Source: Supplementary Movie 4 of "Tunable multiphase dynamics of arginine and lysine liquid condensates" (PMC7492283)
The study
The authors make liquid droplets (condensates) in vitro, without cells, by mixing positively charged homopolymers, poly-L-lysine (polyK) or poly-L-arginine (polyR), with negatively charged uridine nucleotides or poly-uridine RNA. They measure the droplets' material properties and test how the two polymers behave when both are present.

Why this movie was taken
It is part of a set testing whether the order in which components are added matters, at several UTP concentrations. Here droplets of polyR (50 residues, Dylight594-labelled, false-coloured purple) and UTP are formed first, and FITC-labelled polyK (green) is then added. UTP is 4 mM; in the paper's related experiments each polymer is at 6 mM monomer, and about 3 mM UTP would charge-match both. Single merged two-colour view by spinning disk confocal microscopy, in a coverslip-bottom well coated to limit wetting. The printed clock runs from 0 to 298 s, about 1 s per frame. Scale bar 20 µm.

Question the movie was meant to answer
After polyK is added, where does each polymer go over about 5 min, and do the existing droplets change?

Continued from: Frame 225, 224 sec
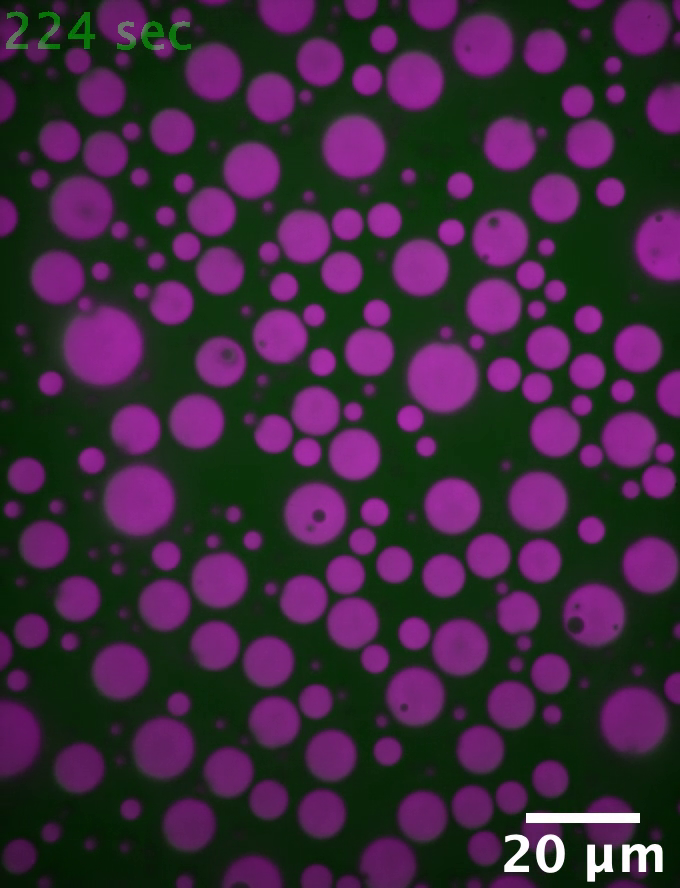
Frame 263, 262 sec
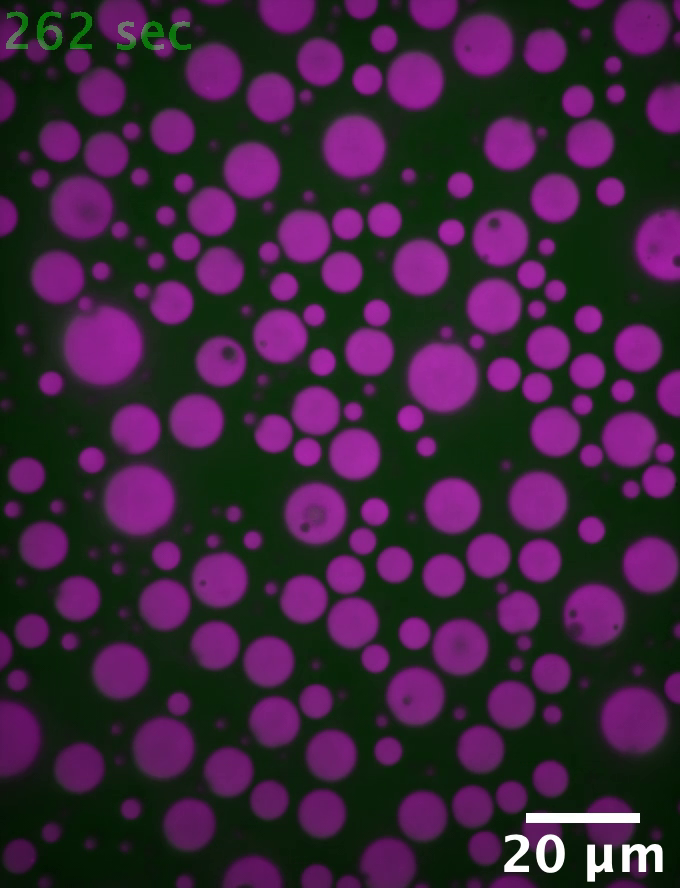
The polyR droplets are still turning over their vacuoles nearly four minutes after polyK arrived. The central droplet's main vacuole stays dark until about 243 s, then spreads over 10-20 s into a wide, ring-like haze that turns brighter than the droplet in FITC, repeating the sequence of the earlier vacuole there. Meanwhile the smaller one beside it becomes clearer at about 1.6 µm. Gradual spreading without sideways movement looks like a vacuole leaving the focal plane, and argues against an abrupt burst here. Buoyancy would move it upward, but so small a vacuole should rise slowly in a liquid much more viscous than water, so internal flow may help.

In the lower-right droplet, the edge vacuole also blurs as a smaller neighbour becomes clearer. A new dot appears in a previously uniform droplet left of mid-field with no visible merger, so trapping at fusion cannot explain every vacuole, and solvent expulsion probably continues. A dark vacuole also becomes clear at the right-edge droplet's margin.

The smaller polyR droplets shrink only slightly more, by less than 0.1 µm on average, so their loss is slowing. No droplets fuse. FITC-polyK remains weak, without visible enrichment inside, and polyR stays condensed.

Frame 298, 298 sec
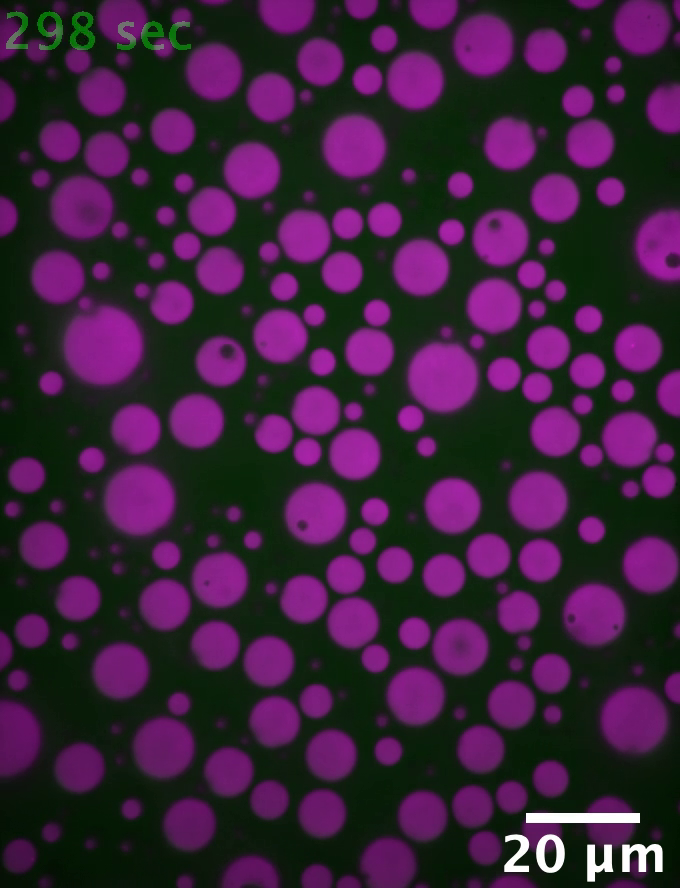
The polyR droplets are still turning over their vacuoles at the end. The central droplet's ring-like haze is gone by 268 s, while its smaller vacuole, about 1.7 µm, stays sharp. In a large droplet below and to its right, another vacuole blurs from a dark dot into a haze and is gone by 298 s, and the lower-right droplet's blurred edge vacuole almost disappears. The right-edge droplet's marginal vacuole gains, reaching about 2.5 µm, and a hazy one near the centre of a large unfused droplet deepens. Losses and gains are close to balanced, so this tally does not show that solvent expulsion is ending.

No droplets fuse, and shrinkage of the smaller ones is now slight. Over five minutes, polyK did not visibly displace polyR from the large droplets, as expected from arginine's stronger UTP binding. PolyR did not hold everywhere, however: from 79 to 298 s droplets about 4-6 µm across lost about 0.7 µm in diameter, and many of the tiniest faded. PolyK's arrival preceded a brief burst of surface enrichment and fusion, then vacuolation and this slow loss. UTP drawn away by polyK would explain the shrinkage, but without a buffer-only addition, flow or dilution could also have contributed. FITC-polyK stays weak, without a distinct compartment, and low uptake remains possible.

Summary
In this cell-free system, cationic polyR and multivalent UTP attract one another and condense into a polymer-rich liquid, and polyK arrives later as a second possible partner for UTP. Until about 23 s the polyR droplets are stable. FITC-polyK appears at 23-24 s, spreads through the dilute phase and peaks near 58 s. Between about 30 and 37 s it briefly concentrates on the tiniest polyR droplets and as beads on the largest, then leaves. Around ten fusions fall in the same window (28-38 s) and round up within seconds, which confirms that the droplets are liquid; a few more follow at 50-78 s and none is clear afterwards.

From about 41-60 s dark vacuoles become visible in droplets that have fused, then grow, move, blur and disappear from view until 298 s. They are probably water-rich fluid inside the polyR phase. At the same time the smaller polyR droplets slowly shrink: those about 4-6 µm across lose about 0.7 µm in diameter from 79 to 298 s, while those above 10 µm barely change. The polyR phase therefore persists, but not untouched.

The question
The movie answers this partly. PolyR stays mainly in its droplets: the dense phase is bright and the solution dark in Dylight at 0, 79 and 298 s. The droplets do change, by fusing (28-78 s), by forming vacuoles (79, 186 and 298 s) and, for the smaller ones, by shrinking (79 to 298 s).

PolyK ends mostly in the dilute phase. After its brief surface enrichment, interiors read about 5-20% below adjacent solution, and haze could supply much of that. No separate polyK phase lasts. In the companion movie at 15 mM UTP, polyK does form its own bright liquid, which engulfs polyR droplets, so such a phase would have been seen; at 4 mM the UTP surplus was evidently too small to sustain one. FITC falls to about 36% of its peak by 298 s, slightly faster mid-field, and the steady polyK droplets at 15 mM fade too, so bleaching probably accounts for much of the loss. Separate channels and a bleaching control are needed to measure uptake.

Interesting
1. Fusion and polyK surface enrichment share one short window. PolyK may first neutralise UTP-rich surfaces, letting droplets merge, and then overcharge them, which would also redissolve polyK/UTP domains. Such charge reversal is known when ATP is added to other coacervates (PMC11053090). The timing is clear, the cause uncertain, because the addition may also push droplets together. Adding buffer alone, and measuring zeta potential, would separate these.

2. Vacuoles favour fused droplets at first. At 111 s all six droplets with new vacuoles are fusion products, which suggests trapped material as a seed; by 262 s several unfused droplets have them too, so solvent expulsion probably adds to it. Two tiny dots present at 0 s should not count as new. Vacuoles passing through focus mimic growth and loss, so z-stacks with an inert dye in the solution would be needed.

3. Shrinkage depends on UTP. In these single fields, droplets 6-8 µm across lose about 1.9 µm in diameter at 1.5 mM UTP, 1.4 µm at 3 mM and 0.4 µm at 4 mM between 80 and 298 s. This fits polyK drawing UTP from polyR when UTP is scarce. Upward focus drift contributes to the dimming of the smallest droplets, but 4-6 µm droplets narrow while staying bright and sharp, unlike in the focus shift at 8 s. Confidence is moderate; time-lapse z-stacks measuring volumes, with a buffer-only control, would decide.

